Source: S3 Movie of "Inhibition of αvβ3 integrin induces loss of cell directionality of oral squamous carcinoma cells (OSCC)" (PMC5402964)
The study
The authors test how DisBa-01, a recombinant snake-venom disintegrin with an integrin-binding RGD motif, affects the migration and adhesion of human fibroblasts and oral squamous carcinoma cells on fibronectin, a matrix protein that cells bind through integrins.

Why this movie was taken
It is part of the adhesion dynamics assays. SCC25 human oral squamous carcinoma cells, transfected with paxillin-GFP (a marker of cell-matrix adhesions), were plated on fibronectin-coated glass (2 µg/mL) in serum-free medium and imaged by TIRF microscopy, which shows only the region close to the glass. Left panel: control, fibronectin only. Right panel: fibronectin with 2 µM DisBa-01 in the medium. The display appears to be inverted, with signal dark on a light background. Frames were taken every 3 s for about 20 min; the printed clock runs from 00:00 to 19:33 (min:s). No scale bar is given.

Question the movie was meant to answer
How do adhesions form, change in size and shape, and persist or disappear over time in each condition, and do the two conditions differ?

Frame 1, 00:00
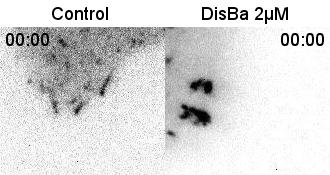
Each SCC25 cell grips fibronectin through integrins, whose cytoplasmic tails recruit paxillin, talin and other adaptors that couple them to actin. Normally, small adhesions form behind an advancing edge, and some lengthen and mature as actomyosin pulls on them. Others disassemble, and this turnover lets a cell move without losing its grip. Paxillin-GFP reports where these assemblies sit against the glass. DisBa-01 carries an RGD motif, so it should compete with fibronectin for RGD-binding integrins (αvβ3 is a known target of this disintegrin). The experiment asks whether that competition alters how adhesions form, grow and persist.

At the start, the control cell holds a tapering protrusion with slender, streak-like adhesions at its tip and along its flank. They point roughly outward, as expected if actin bundles pull on them, while fainter paxillin spots lie beneath the interior. The DisBa-01 cell instead concentrates paxillin in two thick, irregular clusters near its margin, with a few smaller spots nearby. Their lobed outlines suggest several adhesions packed or fused together. The cells already differ, but a single frame cannot show whether the drug caused this or how stable either set is. Paxillin-GFP expression and display contrast may also differ, so darkness is not comparable between cells.

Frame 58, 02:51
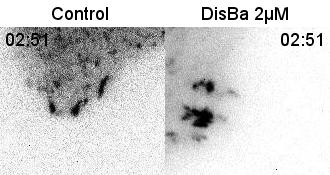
Both cells remodel their grip on fibronectin, but in different ways. The control cell reinforces adhesions it already has: the two at the protrusion tip and the one along its flank stay nearly in place for almost three minutes while they thicken and gain paxillin. This fits maturation, probably with actomyosin tension recruiting more adaptor proteins. The cell's diffuse paxillin signal rises too, so closer membrane contact or a TIRF or display shift may account for part of the gain. The tip barely advances, and fainter interior spots come and go.

The DisBa-01 cell redistributes its adhesions. Its upper cluster thins and loses area, while the lower one fills in and extends outward. Faint new adhesions appear beyond both clusters, first outside the upper one, then below and beside the lower. The drug therefore has not blocked adhesion assembly here; integrins still free to bind fibronectin, perhaps α5β1, could support it. Whether these new contacts mature is not yet clear.

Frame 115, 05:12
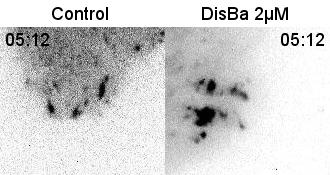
The DisBa-01 cell is spreading outward and shifting its grip with it, building adhesions on its outer side while dismantling older parts on the inner side. Its diffuse paxillin footprint now reaches well beyond where it ended at 02:51, so the new contacts probably sit behind an advancing edge, though the membrane itself is unlabelled. The faint contact beyond the upper cluster first extends outward, then gains paxillin along its length over about two minutes. The one beside the lower cluster also strengthens, the one below it condenses into a dense spot, and another appears still farther out near 04:15, marked by the authors as new. Meanwhile the inner arms of both clusters fade and a small spot farther inside nearly disappears. Contacts formed in the drug can therefore survive and grow, perhaps through α5β1, which DisBa-01 binds about 100 times more weakly than αvβ3 (PMC8835904).

The control cell's tip still does not advance, but its footprint begins to widen outside the flank adhesion. That adhesion thickens in place, while one tip adhesion loses paxillin and thins, so reinforcement is no longer uniform. Interior spots also fade, consistent with turnover of weaker contacts.

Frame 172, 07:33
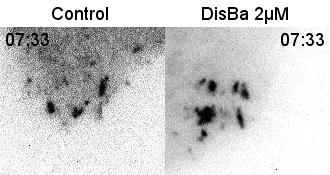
The DisBa-01 cell matures some of its new outer contacts while others fail. The outermost one, a faint spot at 05:12, lengthens back toward the interior while its outer end stays nearly put, then thickens into a dense streak by about 07:00. In other cells such elongation follows an actin bundle and needs myosin-driven actin flow, though little tension (PMC3726642), so these integrins probably remain coupled to actin in the drug. The outer contact beyond the upper cluster resolves into two separate streaks as the link between them dissolves by about 06:06. The contact beside the lower cluster breaks up and fades, so its earlier strengthening did not last. The large cluster loses part of its lower lobe but persists, and a new faint contact appears on the margin beside the old clusters by about 06:45.

The control cell strengthens several small contacts around its protrusion, which the authors mark as new at 05:27, although two of them were already faintly visible. The one below the flank adhesion extends and gains paxillin until about 06:45, then levels off well short of its older neighbours. The one on the opposite flank brightens sharply near 07:00 and is already weakening by 07:33. A faint spot appears beyond the tip as the footprint spreads at the tip and the opposite flank. The weakened tip adhesion regains paxillin, so its earlier loss was not the start of disassembly.

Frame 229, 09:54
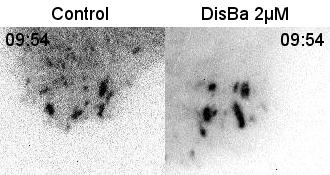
The control cell now matures some of its small contacts and lets others lapse. The one below the flank adhesion, which had gained paxillin until about 06:45 and then paused, gains again from about 08:20 and roughly doubles its signal by 09:35 to form a dense streak. A second slender streak strengthens along the outer side of the flank adhesion. The authors mark both as matured at 09:51, along with a small spot near the tip that had been visible for several minutes. The contact on the opposite flank, also marked new at 05:27, has fallen back from its brief peak and is not marked. Growth in two steps suggests that these contacts coupled to more actin only after a delay. The older adhesions hold their places, so the cell adds grip without releasing it. More interior spots appear from 09:00, although slightly closer membrane contact or better focus could contribute.

The DisBa-01 cell continues shifting its grip outward. Its outermost streak thickens and again lengthens inward from a nearly fixed outer end, while the large cluster, which earlier persisted, loses much of its inner side. Faint contacts appear still farther out, and the weak one on the margin beside the old clusters persists. Assembly and disassembly therefore both continue in the drug, perhaps with adhesion proteins recycled between sites.

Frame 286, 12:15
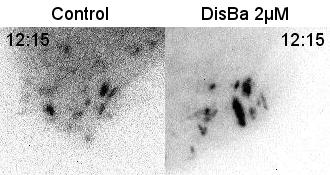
The DisBa-01 cell carries its outward shift into a third generation of contacts. Two faint sites the authors mark as new at 10:09, one beside the dense outermost streak and one farther out, persist for two minutes. By 10:48 the farther site has become a slender streak with a smaller neighbour; all stay weak, so they have survived but not clearly matured. The dense streak widens and again lengthens inward, while the large inner cluster loses most of its paxillin and frays, and the small inner spot above it shrinks. Old adhesions can therefore still disassemble in the drug, probably as adaptor complexes come apart, though the trigger is not visible.

The control cell places a faint contact beyond its tip by about 11:48, and its diffuse paxillin extends there by 12:15, suggesting modest protrusion. The slender outer flank streak separates and persists. The middle tip adhesion and the recently matured streak weaken, but both partly recover at 11:48 as overall signal fluctuates, so their disassembly is unproven.

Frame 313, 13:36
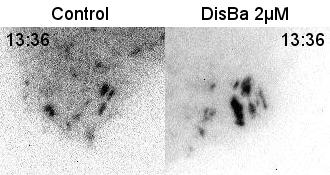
The DisBa-01 cell now strengthens its third generation of contacts, which had survived but stayed weak. The one beside the dense streak gains paxillin and lengthens inward, and the outermost one becomes a longer, more continuous streak, mostly after 13:09. Both probably now recruit adaptors along actin bundles, so maturation continues with the drug present. The dense streak narrows at its outer half and becomes uneven, perhaps the first sign of remodelling. On the inner side, the old cluster breaks into faint fragments, and the spots above and below it fade, continuing gradual disassembly.

The control cell also renews its grip at the front. The newest contact beyond the tip enlarges steadily, and the fainter one nearer the old tip, first seen several minutes ago, persists beside it, supporting modest protrusion. Behind them, the middle tip adhesion thins to a faint line, so its disassembly now looks real. The small spot near it and the recently matured streak also weaken by 13:36, but diffuse paxillin dips across the cell at the same time, so their loss may be temporary.

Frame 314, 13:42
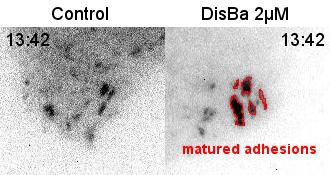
Neither cell visibly remodels its adhesions in these six seconds, as expected when contacts here gain or lose paxillin over tens of seconds to minutes. The authors now class five contacts in the DisBa-01 cell as matured: the two upper streaks, the dense streak and both third-generation contacts. This supports the view that the drug-treated cell still carries new adhesions through to maturity, probably using integrins that remain bound to fibronectin and coupled to actin. The small neighbour between the two third-generation contacts stays faint and unmarked, so contacts born close together differ in fate. The fading inner remnants are also left out, which fits a grip now centred on the outer side.

The third-generation sites went from marked new to marked matured in about 3.5 minutes, against about 4.4 in the control. These marks are only rough timings, since one control contact in that set was already visible before it was marked new, so they give no evidence that the drug slows or speeds maturation. The control cell holds its existing contacts.

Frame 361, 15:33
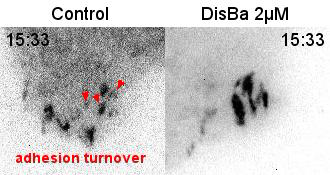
The control cell now moves its grip forward, releasing contacts along the flank while reinforcing those at the front. The contact beyond the tip condenses into a dense adhesion by about 14:18, and the one between it and the older tip adhesion also gains paxillin. Contacts below the older tip adhesion and along the opposite flank strengthen from about 14:00, so the grip also widens. From about 14:42 the flank adhesion shrinks, the slender streak outside it loses much of its paxillin, and the small spot near the old tip, which had recovered by 14:15, fades; the authors mark this area as turnover. Two of these contacts have now been marked new, matured and turning over, a course of about ten minutes. Adaptor complexes probably come apart here as integrins release or actin tension falls, since new contacts strengthen nearby and general dimming alone would not explain that.

The DisBa-01 cell mainly consolidates. Its outermost streak thickens strongly and its third-generation neighbour lengthens to meet the enlarging upper streak. The dense streak persists but shifts its paxillin inward: its outer end keeps weakening while its middle gains. Turnover has not stopped, as the smaller upper streak and the old inner remnants fade. The weak contact on the margin beside the old clusters dims and then recovers without becoming dense.

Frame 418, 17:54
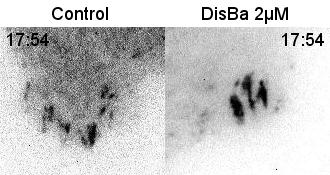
The control cell concentrates its grip at the front of the protrusion. The front adhesion lengthens inward and thickens into a dense streak by 16:57, and a smaller contact strengthens beside it by 17:27, consistent with continued paxillin recruitment under actin tension. Contacts below the older tip adhesion and on the opposite flank also strengthen until about 17:15, so new grip forms around the advancing end as a whole. Signal dips across the cell at 16:00, but the front gain outlasts that dip. Flank turnover does not run to completion: both main adhesions there remain, smaller but present, and the contacts just outside them persist. An interior spot brightens around 16:27 and is gone by 17:27, so it probably never stabilised.

The DisBa-01 cell keeps shifting outward. Its outermost streak thickens and merges with its faint neighbour, while the dense streak and the third-generation contact beside it shorten at their outer ends and the upper streak thins, suggesting partial disassembly. Faint contacts appear still farther out from about 17:00, perhaps a fourth generation. The contact on the margin beside the old clusters has largely faded after about ten minutes without maturing, along with the inner remnants. Diffuse paxillin there falls too, so that margin is probably withdrawing or lifting.

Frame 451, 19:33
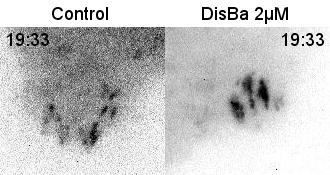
Both cells end the movie taking adhesions apart while keeping their foremost grip. In the control cell, the contact between the front adhesion and the older tip adhesion extends outward and gains paxillin by 18:27, then largely disperses within a minute, so its growth did not bring stability. The older tip adhesion shrinks to a spot, the front one narrows and the contacts on the opposite flank fade. Along the flank, the upper inner contact fades while the outer neighbour of the lower one strengthens, a local outward exchange that bleaching or defocus alone would not explain.

In the DisBa-01 cell, the old dense streak loses paxillin from about 18:00 and turns patchy after 19:00, and the upper streak thins and frays. The outermost streak stays dense, and the fourth-generation contacts beyond it persist but remain weak.

Adhesions thus form, mature and disassemble in both conditions. Any drug effect on their rates or lifetimes would need measurements across many cells, because this movie shows only one cell per condition.

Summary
SCC25 cells hold fibronectin through integrins, and paxillin-GFP reports where adaptor proteins assemble on them. New contacts stay weak, disassemble, or mature by gaining paxillin, probably as myosin-driven actin flow engages them.

The control cell first reinforced its tip and flank adhesions (to 02:51), then strengthened small contacts (05:27), some of which matured by 09:51. It placed a further contact beyond its tip from about 11:48, shrank its flank adhesions from about 14:42, and built a dense front adhesion by 16:57. Its footprint spread by roughly the length of its flank adhesion at the tip, and also along both flanks.

The DisBa-01 cell began with two thick clusters, then spread steadily outward and moved its grip with it in successive generations. New outer contacts appeared by 04:15, and one was a dense streak by 07:00. A third generation appeared by about 10:09 and was marked matured at 13:42; fainter contacts followed from about 17:00. Meanwhile the original clusters dissolved to faint remnants by 15:33. By 19:33 the older outer streaks were also losing paxillin, so integrin-based adhesion remained dynamic in the drug.

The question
The movie answers this partly. It shows that adhesions form, mature and disassemble in both conditions (00:00, 07:33, 12:15, 15:33, 19:33). Contacts last from about a minute to the whole movie in the control, and from a few minutes to more than 15 in the drug.

The patterns differ: the control cell spreads its contacts around a protrusion and keeps shrunken flank adhesions, whereas the DisBa-01 cell packs large adhesions together and replaces inner ones with outer ones as its edge advances. The authors' turnover label at 15:33 marks only the control, where two contacts ran from new to matured to turnover in about ten minutes, yet the drug-treated cell also loses adhesions. The authors' marks show no slower maturation in the drug, but they are rough. One cell per condition, already different at 00:00, cannot establish a drug effect.

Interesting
First, the dense DisBa-01 streak lengthened inward from a nearly fixed outer end (05:12 to 12:15), then lost paxillin from that outer end. The growth suggests that integrins stayed coupled to an actin bundle. It does not show how much force they carried, since in other cells growth continues when tension falls by 75% (PMC3726642). I am fairly sure of the growth, less of the cause. Imaging actin with paxillin, traction force microscopy and graded myosin inhibition would test it.

Second, the DisBa-01 cell lost its old clusters while building outer contacts. It may recycle adhesion proteins or rely on integrins that the drug blocks less; DisBa-01 binds α5β1 about 100 times more weakly than αvβ3 (PMC8835904). The replacement is clear; the mechanism is a guess. Photoconvertible paxillin could trace recycling, and live integrin labels with α5β1 or αvβ3 blockade could test the shift.

Third, a control contact matured in two steps: it gained paxillin until about 06:45, paused, then roughly doubled its signal between 08:20 and 09:35. This could mark a second coupling to actin, perhaps as a bundle formed. I am moderately sure of the pause, since signal fluctuates. A vinculin or talin tension sensor, imaged with paxillin and actin across many contacts, would test it.

